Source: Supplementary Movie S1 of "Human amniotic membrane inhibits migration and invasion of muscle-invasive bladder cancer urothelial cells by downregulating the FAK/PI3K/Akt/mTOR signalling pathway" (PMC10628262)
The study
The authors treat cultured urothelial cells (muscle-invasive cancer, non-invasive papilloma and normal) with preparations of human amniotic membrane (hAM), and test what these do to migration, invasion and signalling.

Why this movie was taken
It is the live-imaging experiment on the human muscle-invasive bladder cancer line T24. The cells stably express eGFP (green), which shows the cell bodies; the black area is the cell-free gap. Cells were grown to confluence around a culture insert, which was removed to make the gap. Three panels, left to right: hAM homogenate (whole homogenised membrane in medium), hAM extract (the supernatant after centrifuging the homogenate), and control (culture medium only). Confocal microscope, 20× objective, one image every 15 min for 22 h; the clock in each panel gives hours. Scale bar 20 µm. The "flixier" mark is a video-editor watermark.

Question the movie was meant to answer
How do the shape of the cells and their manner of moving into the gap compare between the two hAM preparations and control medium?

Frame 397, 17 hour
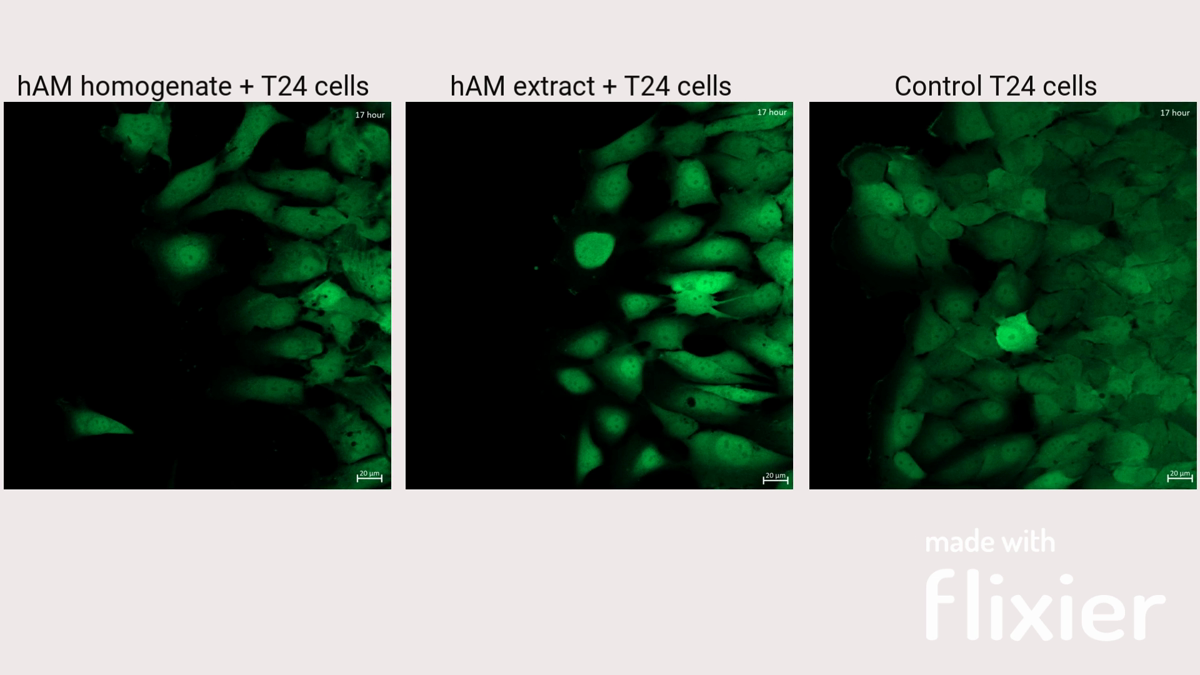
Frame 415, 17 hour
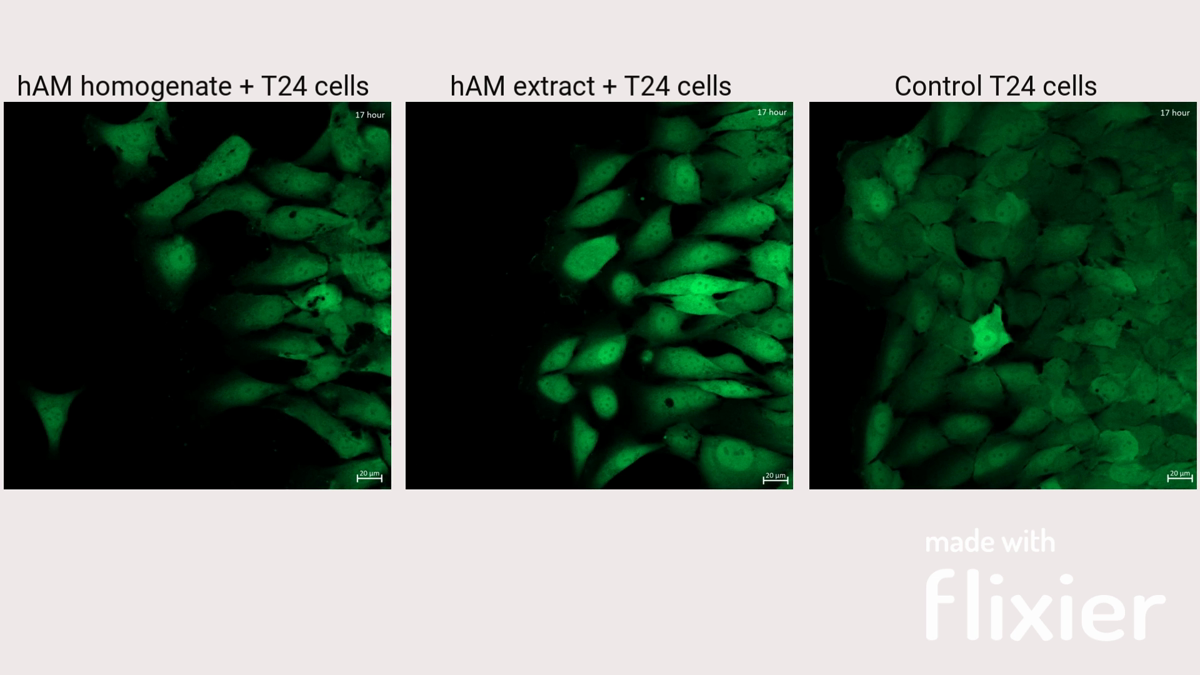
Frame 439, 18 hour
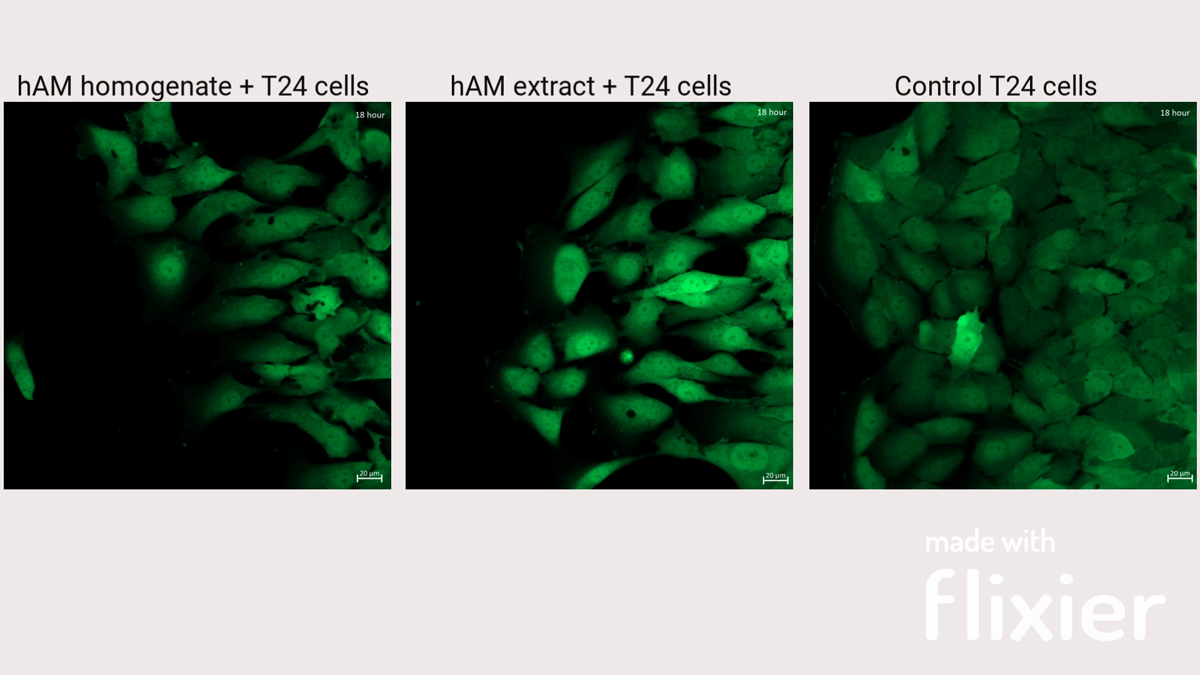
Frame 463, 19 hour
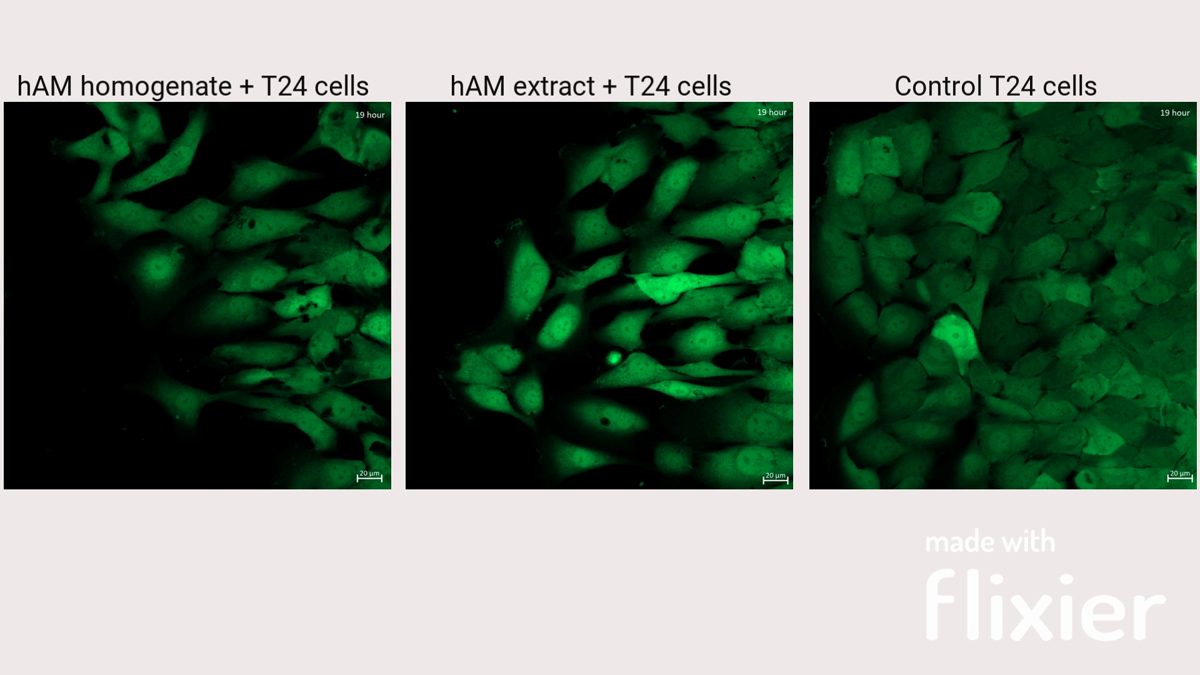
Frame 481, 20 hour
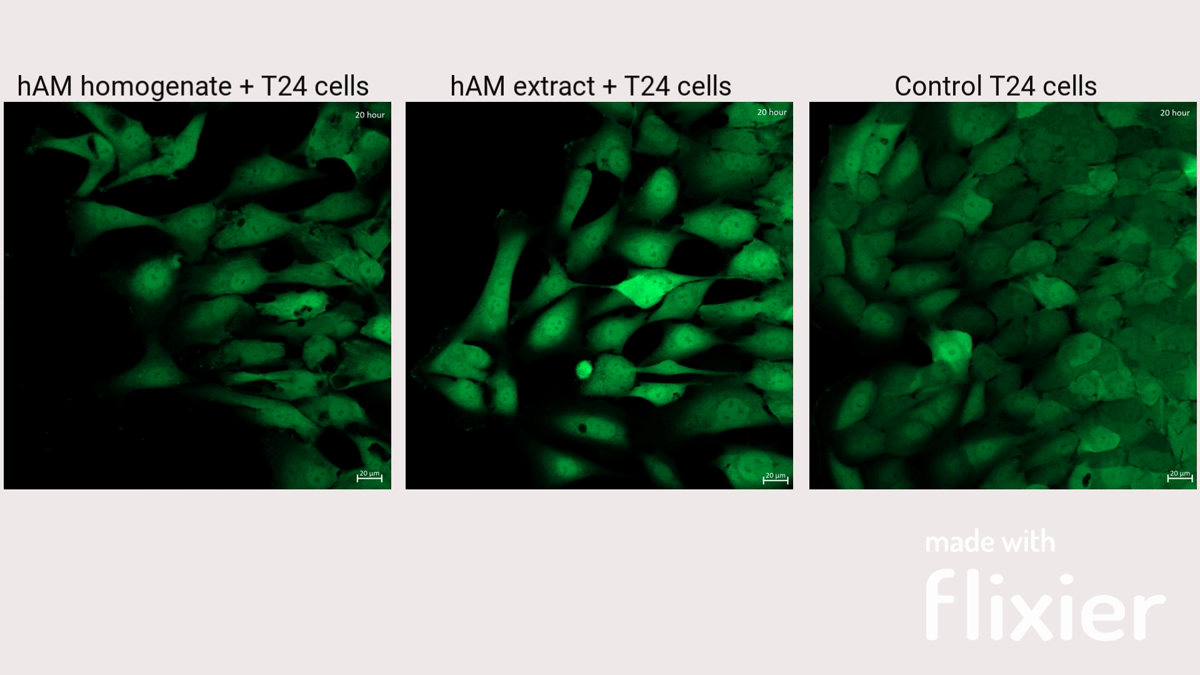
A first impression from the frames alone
Extract population fills in, then its followers pull apart into smooth rounded holes while the front still advances. Seen: extract cover behind the front improves until about 17-19 h. Holes with smooth inward-curving borders then enlarge between followers. Earlier notes estimate rear bare area at about 9% near 19 h, 20% near 20 h and about a quarter at the end, against under 1% in control. The cells do not simply migrate less: they lose cohesion late, after a period of partial success. Inference: this resembles dewetting, where contractility exceeds cell-cell and cell-substrate adhesion. The front may also outrun the supply of followers. A late onset would fit slow remodelling of junctions or matrix, or depletion of a soluble factor, better than an immediate block to movement.

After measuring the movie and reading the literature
Extract-treated cancer cell sheet reopens with holes
In the one filmed field of bladder cancer cells given amniotic membrane extract, the sheet behind the moving edge filled in until about 17 hours and then opened larger holes in its middle and lower parts, while the one untreated field, denser at the end, stayed closed; the cause was not tested.

What is missing comes first. There is one field per condition, no density-matched control and no junction or force data, so cause is untested. Of two tracked time windows, only one supports my favoured cause.

T24 bladder cancer cells in hAM extract were filmed closing a gap. The reader saw the sheet fill in, then its followers part into smooth round holes while the front advanced, and read this as late loss of cohesion like dewetting.

The time course is real in this field. In the rear 160 um, bare area falls from 51% (8-10 h) to 13% (16-17.5 h), then rises to 24% (21-22 h); control ends at 0.1%. Three cut-offs agree, focus is stable and the front keeps moving.

Several details go against the wording. Two of three vertical thirds reopen; the top one does not. Of 37 extract hole tracks, 18 begin before 17.5 h. What changes is size: 1 of those 18 exceeds 2,000 um2, against 7 of the 19 later ones. Only 9 of the 19 are compact, and only 2 of 37 are largest in the last frame. Control also opened one large hole, at 14 h, and resealed it.

Why? From 19 to 21.75 h a followed group of extract cells enlarged 1.25-fold and its control counterpart 1.17-fold, with overlapping intervals; extract cover fell to 0.88 while control cover rose to 1.18. Extract followers also sped up once near 20 h, in one zone from 9 to 18 um/h. This suggests similar stretch and poorer covering. But from 16 to 18.75 h extract cover fell to 0.95 with no measured enlargement, which stretch does not explain and cell shrinkage would. Contractile dewetting therefore stays open, though nothing recoils and the paper finds RhoA and RhoC unchanged by extract. Lower density stays open too: control had more cells per strip.

A fixed 17-19 h switch is the weakest part. Another extract field, in the paper's Fig. 2, has large holes by 11-13.5 h. Fig. 1C' shows rounded bare areas at 24 h, and Fig. 1P shows high closure at 48 h, so wounds still largely close.

The source paper already reports 'many intercellular spaces' in treated cells and none in control. The nearest other work opened, on hAM homogenate, shows T24 detaching from confluent cultures. What remains new is a time course and hole counts in one field: a new case of a known kind. Replicate fields at matched density, with tracked nuclei, would settle the cause.

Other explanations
A. Dewetting by contractility, the reader's reading (about 20%). For: covered area of the followed cells falls to 0.88, and 0.95 with no measured stretch earlier; blob counts steady at 31-34 from 19 h while cover falls. Against: front and followers keep moving forward; covered-pixel GFP does not rise (68.3 at 19 h, 66.2 at 21.75 h); only 9 of 19 late holes are compact; paper reports no extract effect on RhoA or RhoC. Contractility itself untested.
B. A timed switch near 17-19 h: N-cadherin loss, matrix remodelling or extract depletion (about 8%). Against: Fig. 2 extract field opens by 11-13.5 h; 18 holes started before 17.5 h here; N-cadherin protein unchanged by extract. For: coverage does turn near 17 h in this field.
C. Low density or low supply alone, no special weakness from extract (about 20%). For: control opened a 2,693 um2 hole when thinner, and had 44-47 blobs per strip against 31-35 in extract from 16 h (control undercounted by eye). Against: that control hole resealed in about 1.5 h; steady extract counts do not show late thinning. A matched test cannot be run with these fields.
D. Focus, bleaching or display (about 2%): a check stable; lamellae still visible on a log scale.
Remainder (about 5%): unlisted, such as local cell death or field-to-field chance.

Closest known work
Nearest: PMC10628262 (source, opened): same cells, treatment and movie; reports intercellular spaces and individual migration. Left as new: the fill-then-reopen time course, hole counts and coverage comparison, in one field.
PMC8267883 (opened): same lab and line; hAM homogenate detaches confluent T24, cover 22.7% at 24 h (rough homogenate) and lower later; homogenate, not extract, and not an advancing sheet. It also notes large intercellular spaces in untreated T24.
PMC8514103 (opened): RAS-driven active dewetting of confined MCF10A on soft substrates, prevented by ROCK or myosin inhibition; inward retraction of whole islands, unlike this forward-moving sheet.
PMC5379206 (opened): HGF raises speed and lowers neighbour correlation in expanding MDCK islands; no holes measured in the passages read.
PMC13469578 (opened): model of spontaneous holes in low-friction monolayers through topological defects.
PMC11525174 and PMC5990758 (search abstracts only, not opened): rupture strength of monolayers; migration without proliferation.

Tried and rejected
Focus loss and bleaching. Threshold effect (three cut-offs agree). Field-wide opening (top third does not reopen). New holes only after 17 h (18 of 37 tracks start before 17.5 h). All holes smooth and round (9 of 19 late ones compact). Thinning by cell loss: blob counts do not fall (31 at 19 h, 34 at the end) though strip GFP goes from 58.9 to 47.6; the counter is unvalidated and was visibly too low for control, so neither proves anything. Extract-only holes: homogenate has holes too, but its 160 um strip only improves. First tracking run returned nothing; replaced by a check. With call budget spent, no further tests could be run.

